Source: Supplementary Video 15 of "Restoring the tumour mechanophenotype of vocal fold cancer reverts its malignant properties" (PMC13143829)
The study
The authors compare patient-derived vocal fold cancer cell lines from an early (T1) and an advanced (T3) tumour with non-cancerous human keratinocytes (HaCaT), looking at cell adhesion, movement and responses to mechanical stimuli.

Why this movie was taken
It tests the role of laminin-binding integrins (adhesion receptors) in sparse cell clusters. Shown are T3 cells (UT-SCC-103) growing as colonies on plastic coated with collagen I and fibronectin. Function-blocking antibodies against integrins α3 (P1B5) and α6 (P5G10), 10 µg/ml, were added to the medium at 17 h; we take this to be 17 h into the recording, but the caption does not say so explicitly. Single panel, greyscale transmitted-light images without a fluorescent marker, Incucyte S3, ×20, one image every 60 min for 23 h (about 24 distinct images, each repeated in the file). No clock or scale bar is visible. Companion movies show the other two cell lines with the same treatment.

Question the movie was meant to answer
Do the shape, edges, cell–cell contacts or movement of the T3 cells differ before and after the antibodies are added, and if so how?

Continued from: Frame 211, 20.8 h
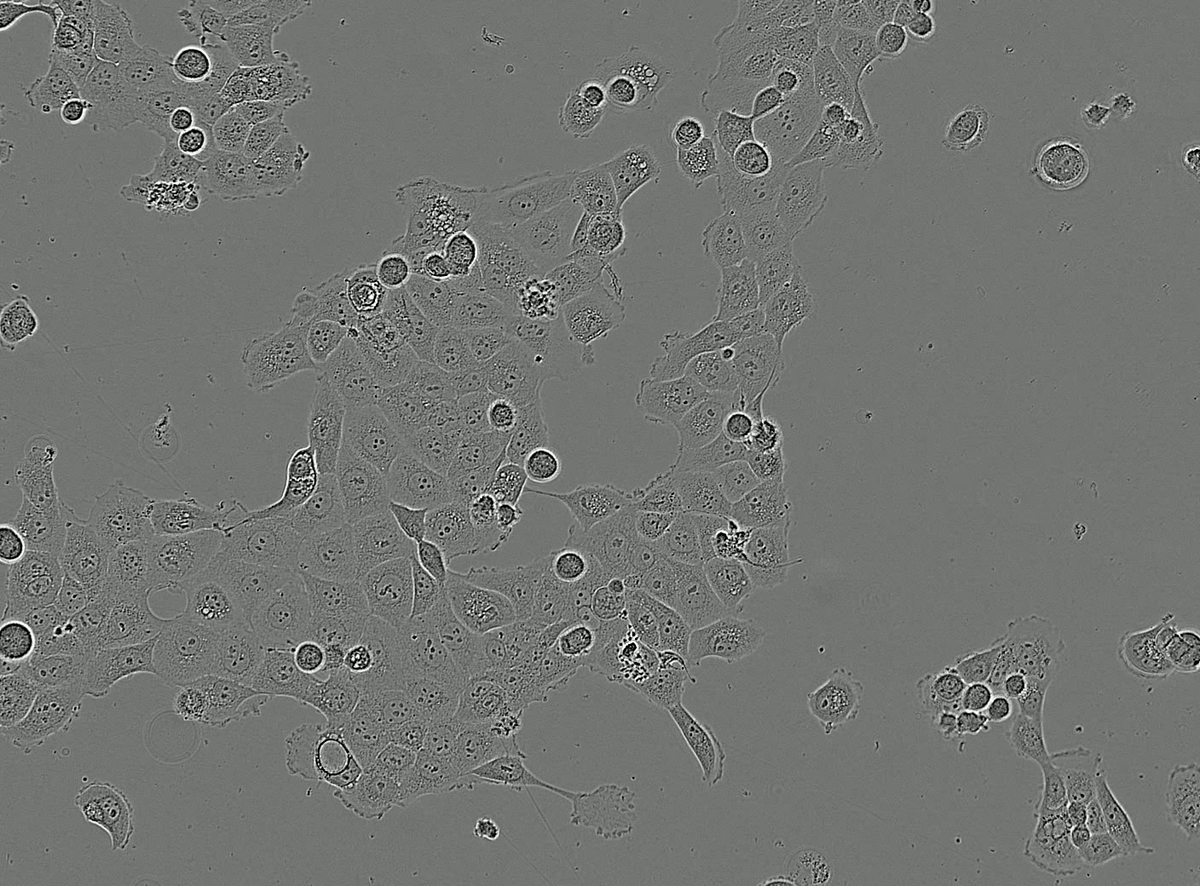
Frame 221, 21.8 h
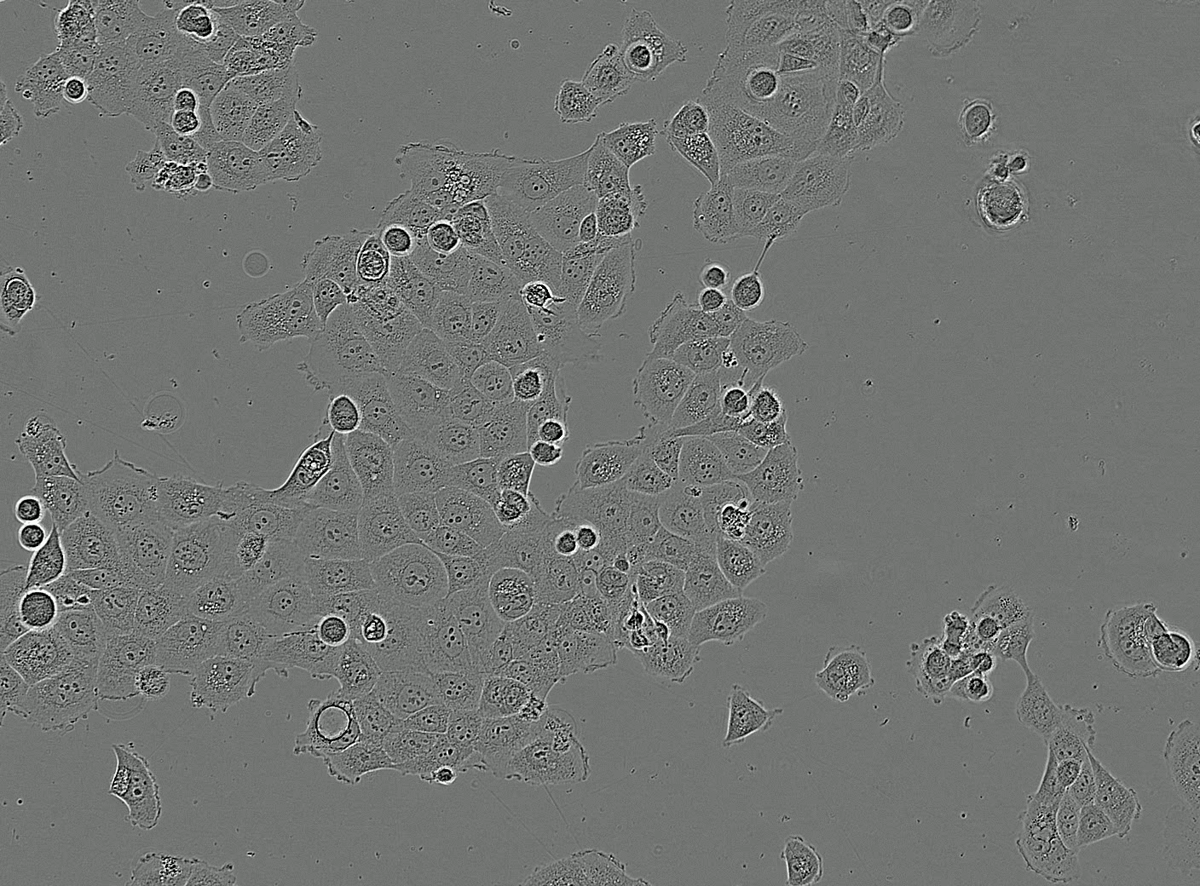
Six to seven hours after the probable antibody addition, the T3 cells zip the central sheet to the right limb. The lower cleft and the pocket left by the oval gap are replaced by flat, joined cells, and neighbouring spindles spread into the sheet. The bridging cell has lost its tether and spreads on the limb's edge, so cleft closure did not depend on that link lasting. Cell cover climbs back to about 54% of the field, close to its pretreatment level, so the retraction is largely reversing. Alternative integrins, recovery from handling or incomplete blockade could explain this.

Two round cells facing the cleft are each replaced by a pair of small round bodies, as expected of division; rounding there was probably mitotic rather than antibody-induced detachment.

Elsewhere tension wins: the upper-right link thins from joined flat cells to a single strand ending in a round cell, with two more round cells below. Mitotic rounding may have weakened it. An elongated lower-margin cell detaches and shortens, while the fan's narrow neck is replaced by a broad cell. These local breaks have precedents before treatment, so the likely antibody response is the colony-wide retraction, not any single event now.

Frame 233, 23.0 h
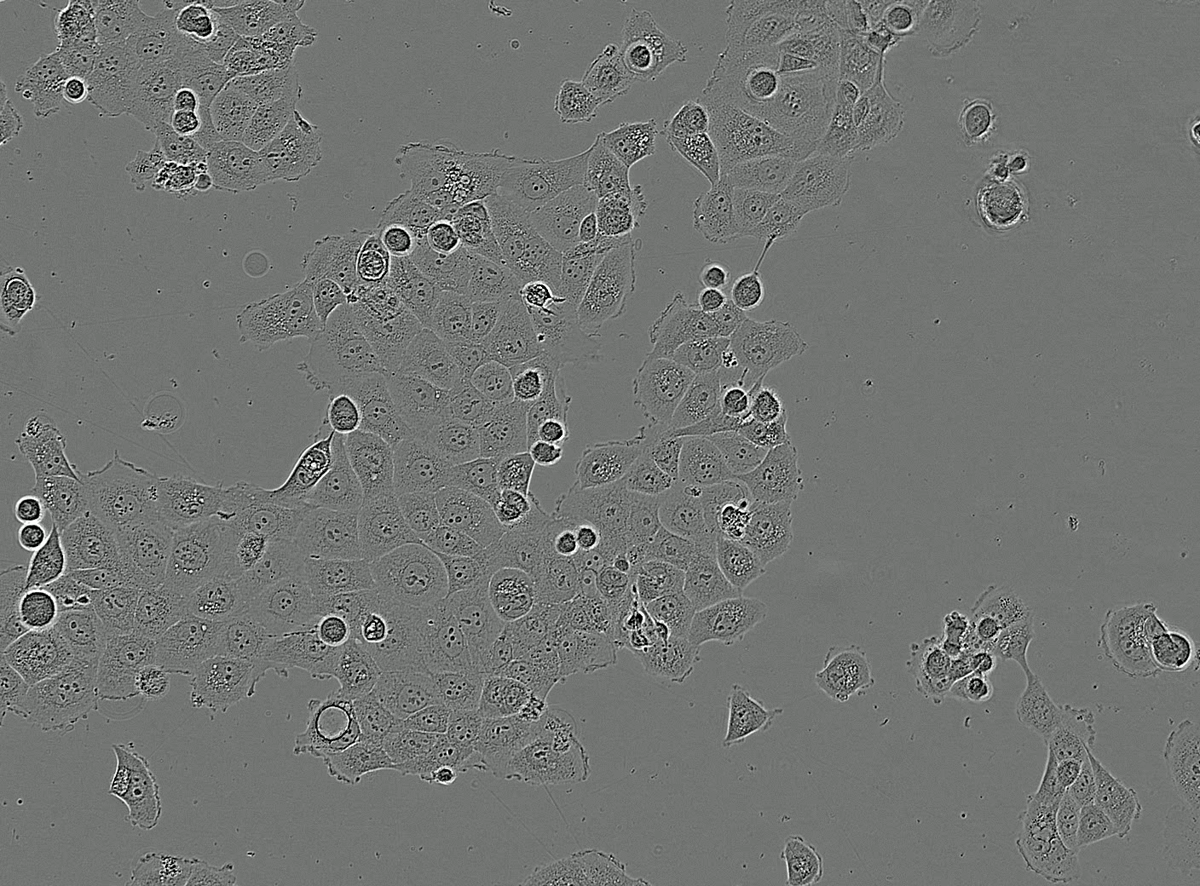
The T3 colonies show no new behaviour here: every cell, down to the granules and the blebs of dying cells, is unchanged since 21.8 h. Living cells that remodelled every hour would not stop so completely, so this is almost certainly the last image repeated, not an antibody-induced arrest.

The evidence therefore ends six to seven hours after the probable addition between 14.9 and 15.9 h. The colonies retracted together with it, lost broad lamellae, advanced little for about three hours, then regained most of their area by 21.8 h. Throughout, most cells stayed flat and joined, and many probably divided. Laminin-binding α3 and α6 integrins thus probably support spreading and edge advance here but are not needed for cohesion, with collagen- and fibronectin-binding integrins likely holding the cells down and aiding recovery. Medium change and handling came at the same moment, and incomplete blockade remains possible; this movie has no control given a non-blocking antibody.

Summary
T3 cells hold their colonies together by balancing substrate adhesion and protrusion against contractile tension carried across cell–cell junctions. Through 13.9 h, edges spread, contracted and respread locally. A strand to the side branch broke at 3 h and rejoined by 4 h, a beaded row of contracted cells at 5.0 h flattened by 6.9 h, and the patches had merged into a broad sheet by 11.9 h. Meanwhile, cells died within the sheet without leaving a lasting hole, and round cells gave way to pairs, probably by division.

Antibody very probably arrived between 14.9 and 15.9 h: the plate shifts sideways at the seventeenth image in this and the companion colony movies, and loose debris is washed away here. The T3 colonies retracted together at that step, from about 57% of the field to 49%, and to 46% by 17.8–18.8 h, and tears opened inside the sheet at 16.9 h. One tear closed by 18.8 h; the larger oval one broke into the neighbouring cleft at 19.8 h and closed only by 21.8 h, when cover was back to 54%. The 23.0 h frame repeats that image.

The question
Yes, the cells differ, mainly in spreading and edges. Before treatment, edges carried broad, thin lamellae and some borders were faint (5.0, 11.9 h). Afterward, colonies are more compact and cobblestone-like, with smoother edges and sharper junctions (15.9–18.8 h). New edge advance fell from about 12% of colony area per hour to 4–7% through 18.8 h, then recovered by 19.8 h. Cell–cell contacts largely held, with no scattering or mass detachment. This suggests that α3/α6 support spreading on cell-made laminin, whereas cohesion does not need them; in other keratinocytes, blocking both abolishes attachment to laminin-332 (PMC3341393). In the companion movie, T3 cells given E-cadherin antibody at the same step show no fall in measured cover but narrow and separate, so handling alone is unlikely to shrink the colonies. Their borders sharpen too, so sharper junctions here are partly medium or focus. There is no isotype control in these colonies, each condition is one field, and single-cell speed was not measured.

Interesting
1. T3 strands break and rejoin within about an hour (3–4 h), and escaped single cells can be recaptured. Reversible fragmentation could let a tumour shed cells without permanently losing cohesion. I am confident of the rejoining, less so of the cause. Traction-force imaging, blebbistatin and labelled E-cadherin would test whether tension or junction failure leads.

2. The untreated sheet stays closed around a dying cell (9.9–11.9 h), suggesting extrusion or engulfment, whereas after treatment a gap opens where a dying cluster lay (16.9 h) and takes two hours to close. Weaker spreading could slow this sealing. Confidence is low to moderate, because height is invisible and this is one case. Confocal stacks with caspase and actin reporters, with isotype controls, would test it.

3. Very large cells and vacuolated cells, some apparently containing round bodies, recur (0.0, 5.0, 23.0 h). They could reflect polyploidy and cell-in-cell engulfment (entosis or phagocytosis), or simply stress vacuoles and overlapping cells. Confidence is low. Two-colour cell mixing, membrane and lysosome labels, DNA-content measurement and ROCK inhibition could distinguish these.

